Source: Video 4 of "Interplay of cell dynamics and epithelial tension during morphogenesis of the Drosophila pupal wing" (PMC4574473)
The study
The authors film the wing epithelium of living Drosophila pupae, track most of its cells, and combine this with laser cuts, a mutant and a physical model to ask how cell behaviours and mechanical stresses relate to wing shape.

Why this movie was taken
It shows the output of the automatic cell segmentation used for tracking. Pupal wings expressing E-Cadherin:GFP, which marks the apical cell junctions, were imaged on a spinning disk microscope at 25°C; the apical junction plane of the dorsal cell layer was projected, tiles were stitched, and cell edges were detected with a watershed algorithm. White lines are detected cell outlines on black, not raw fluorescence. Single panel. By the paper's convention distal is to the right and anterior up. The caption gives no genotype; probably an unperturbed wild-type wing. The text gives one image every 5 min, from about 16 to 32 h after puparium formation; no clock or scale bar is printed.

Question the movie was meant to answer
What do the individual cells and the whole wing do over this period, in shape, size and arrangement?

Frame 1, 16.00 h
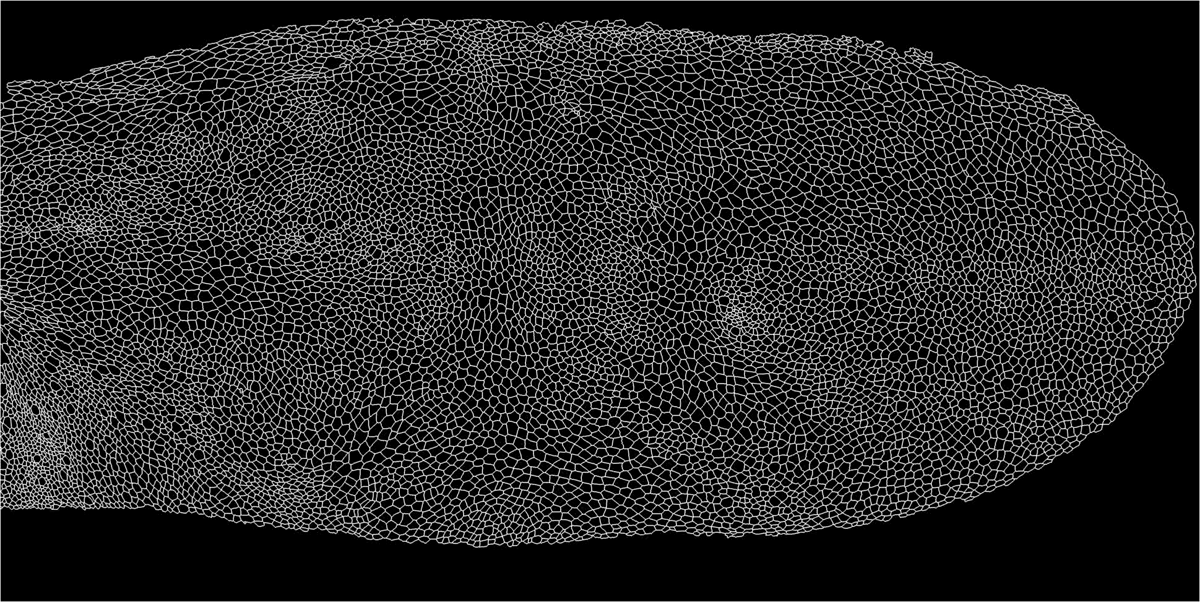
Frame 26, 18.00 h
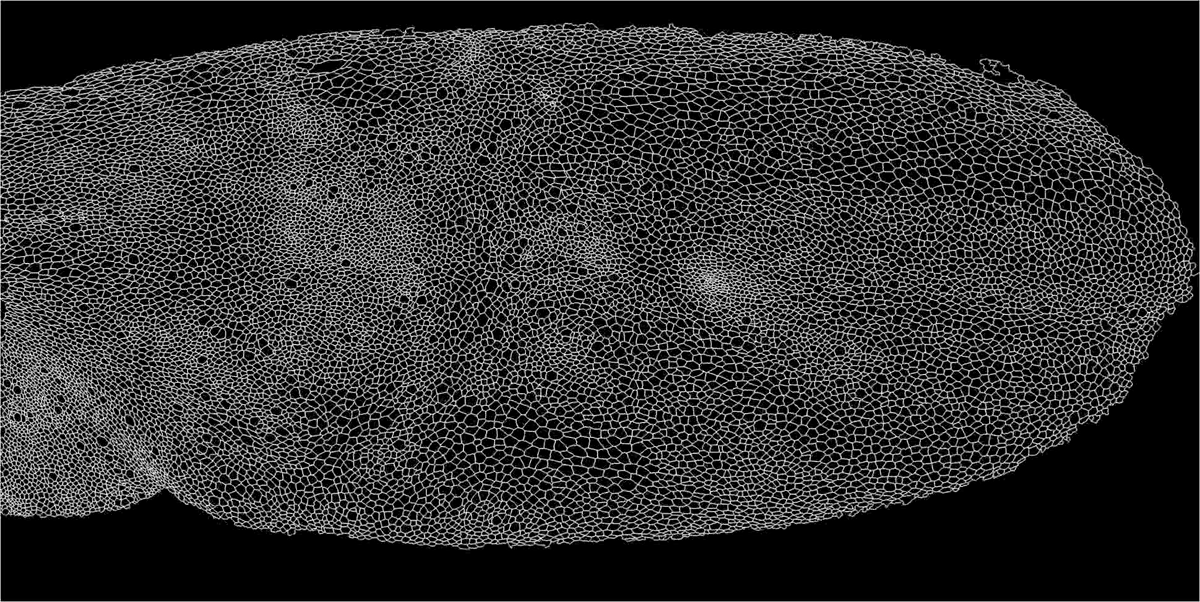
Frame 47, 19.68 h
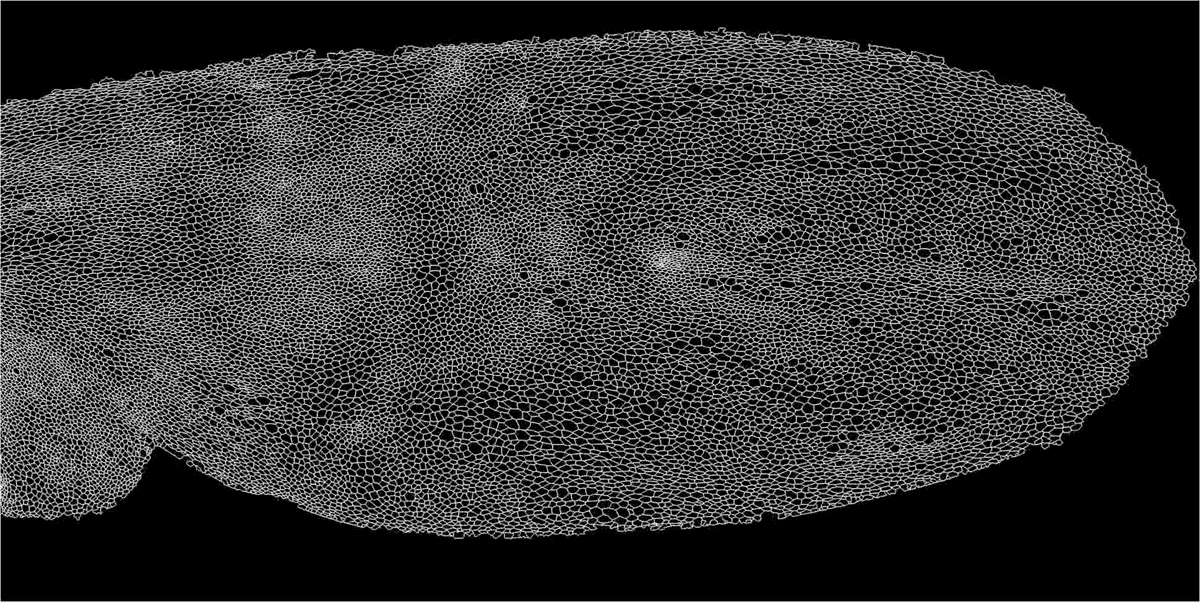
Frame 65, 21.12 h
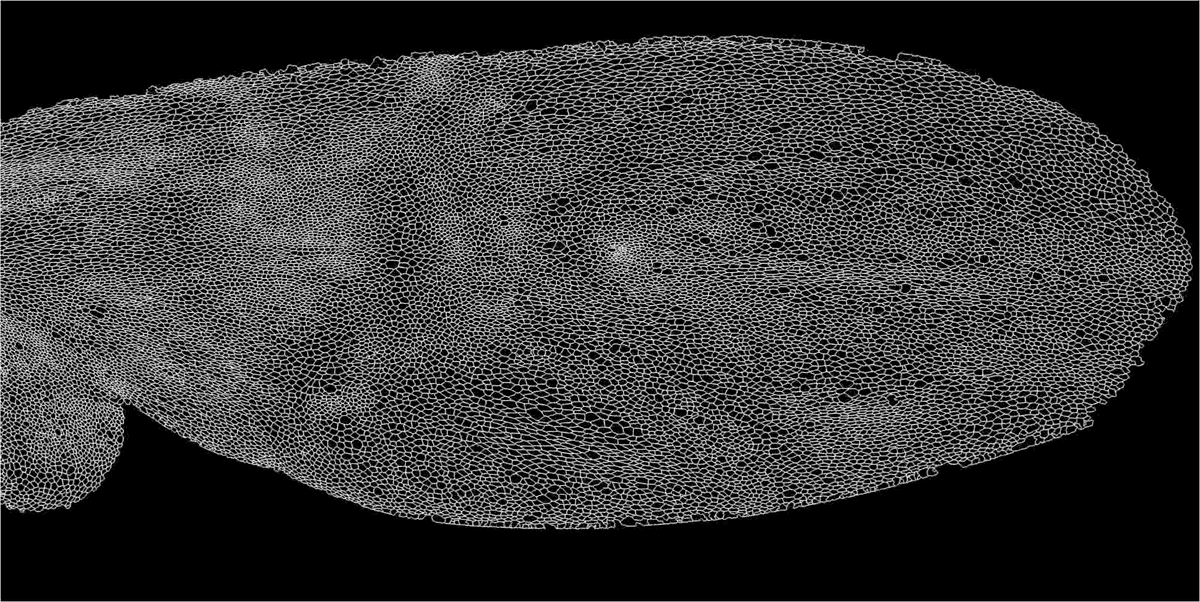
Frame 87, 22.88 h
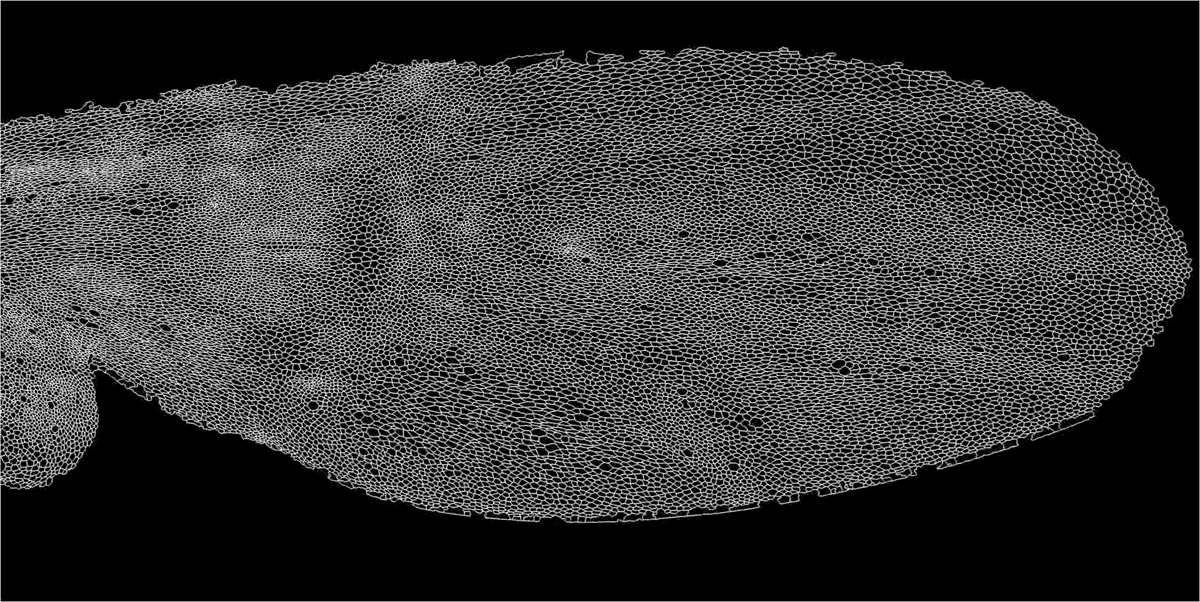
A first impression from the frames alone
Anterior and posterior halves of the blade change width in opposite directions. Seen: between 16 and about 20.5 h the compact mid-blade patch moves clearly toward the anterior margin as well as toward the hinge, then stops shifting anteriorly. By eye on the contact sheets it goes from slightly posterior of the blade's midline to clearly anterior of it. The anterior tissue beside it narrows by roughly a quarter, and the posterior tissue widens by perhaps a fifth. A small compact spot in the anterior-proximal blade moves anteriorly much less, so the tissue between it and the patch narrows too. The modest overall narrowing in the notes therefore hides two opposite deformations. Inference: during the mitotic wave, divisions or neighbour exchanges may widen mainly the posterior blade while the anterior blade converges, or the hinge may pull with an anterior bias. Rolling of the wing about its long axis, carrying cells around the margin in projection, is the main alternative.

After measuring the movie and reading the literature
Posterior wing seems wider as hidden cells appear
In this one movie of a fly pupal wing, the back half looks wider between 16 and 20.5 hours mainly because cells hidden around its edge come into view; tracked cells show the front half narrowing by about a fifth and the back half changing little or narrowing slightly.

Untested first: tilt and flattening could not be measured, because only projected outlines are available, and only one wild-type wing was tracked. The cause below is therefore inferred; the arrival of cells is seen.

Between 16 and 20.5 h the Drosophila pupal wing turns from an inflated two-layered bag into a flat blade while its hinge contracts. The first reader saw the mid-blade patch move anteriorly and proposed that the anterior half narrows while the posterior half widens.

The visible change is real. Anterior edge to patch falls from 279 to 214 px, patch to posterior edge rises from 220 to 273 px, and total width hardly changes.

But the posterior edge is not made of the same cells throughout. Of 234 posterior edge cells at frame 1, 92 could be followed without a break, and 92 of 92 ended more than 15 px deeper, from a median of 9 to 54 px. None of 316 posterior edge cells at frame 63 traced back to frame 1. In 11 of 11 transects a gap of 36-65 px opened posteriorly, and none anteriorly. The new crescent grew mostly between frames 11 and 63, then levelled off. Away from the margin, posterior tissue widened in 0 of 11 transects (0.86-0.99), while anterior tissue narrowed in 11 of 11 (0.79-0.83).

Some measurements point the other way. One posterior line gained 4%, the proximal posterior margin strip stretched to 1.25, and dumpy's posterior half read 1.04. Also, 165 of 308 anterior edge cells first appear at the edge, so broken chains alone prove little; only 15 of 249 anterior chains survive. Part of the apparent gain also comes from the patch sliding proximally to a wider level (inference).

The source paper holds the explanation. Figure 3A/A' shows tracked cells leaving a broad posterior-distal crescent by 32 h, and the Methods exclude cells becoming visible late because the layers appose. TissueMiner makes the general point, and re-apposition at about 20 h fits the timing. Figure 2's cross-sections are at 22 h only and do not test it. The reader had named this rival. Flattening seems likelier than a pure roll, as little is lost anteriorly, but this is undecided.

What remains is an unequal, same-sign narrowing. It lies in projected area rather than length, as changing tilt would give, and it weakens distally. It cannot be settled here.

Conclusion: observation confirmed; opposite deformation not supported in this wing; mainly hidden margin cells coming into view, already recognised by the authors. Its use is as a warning against measuring wing halves from outlines.

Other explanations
1. True opposite deformation (posterior widens by division or rearrangement). For: apparent +24%; proximal posterior margin strip 1.25, +4% on one line, outer sixths 1.14, 1.19 and 1.30 on proximal lines. Against: posterior interior widens in 0 of 11 transects; the strip is where un-foreshortening is expected, though that is inferred. Division and T1 contributions per half were not computed. Likelihood 0.05.
2. Real same-sign asymmetry. For: anterior narrows more than posterior in 11 of 11 transects; interior 0.81 [0.80-0.83] versus 0.95 [0.92-0.98]. Anterior cells end more elongated, and dumpy keeps a similar ratio between halves (0.94 versus 1.04). Against: it lies in projected area (0.84 versus 0.97), not PD stretch (1.04 versus 1.01), as changing tilt would produce; transects in one wing are not independent; it weakens distally (0.80 versus 0.85-0.88 at x 900-1000). Likelihood that some part is real: 0.5.
3. Pure rigid roll. For: about 7 px lost anteriorly; 13 of 15 anterior chains move closer to the edge. Against: posterior gain of 28-57 px is several times larger, though a roll on an unevenly curved edge need not be equal. Likelihood as sole cause 0.15.
4. Hinge pull with an anterior bias: not tested. The prox-sev wing (Fig 3-fig supp 2C) has an untracked posterior-distal rim, which hints that the hinge is not required for emergence.
5. Drift or segmentation. Against: tip and total width nearly constant, no duplicate frames. For: edge outlines flicker, especially anteriorly. It does not explain 92 of 92.

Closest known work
PMC4574473 (source, passages and figures opened): the nearest; same emergence, handled by exclusion. Not found there: the numbers for the two visible half-widths.
PMC4946903 TissueMiner (opened, passages): margin cells may move in and out of view and are filtered out; same point as a method issue.
PMC10897427 (opened, passages): inflation 10-20 h, re-apposition at 20 h; timing only.
PMC4811803 (opened, passages): strong convergence-extension in anterior and posterior wing domains, tilted about +/-45 degrees, milder medially; no opposite AP sign in the passages read.
PMC10843330 (opened, passages): anterior and posterior regions defined, but the analysis found is along PD.
PMC7617321 (opened, passages): AP-oriented divisions at 16-18 h; no half-width comparison found.
PMC11698434 (listing only): adult AP asymmetry from the disc.
Left as new: only the size of the illusion in this wing, and the unresolved unequal narrowing.

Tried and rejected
A check edge measurement was invalid (border lines filled the mask); replaced by a check. Matching Video 5 to the main movie gave a broad correlation (about 0.63) without a sharp peak, so wing identity rests on appearance. Cell shape as a tilt test was inconclusive: both margins start elongated and the posterior interior is not more foreshortened by shape than the anterior. Video 2 tracking is coarse and some distal points left the tissue. Backward tracing of edge cells does not separate the sides cleanly, because 165 of 308 anterior cells also start at the edge. Strain per half split into division, T1 and elongation was not attempted.

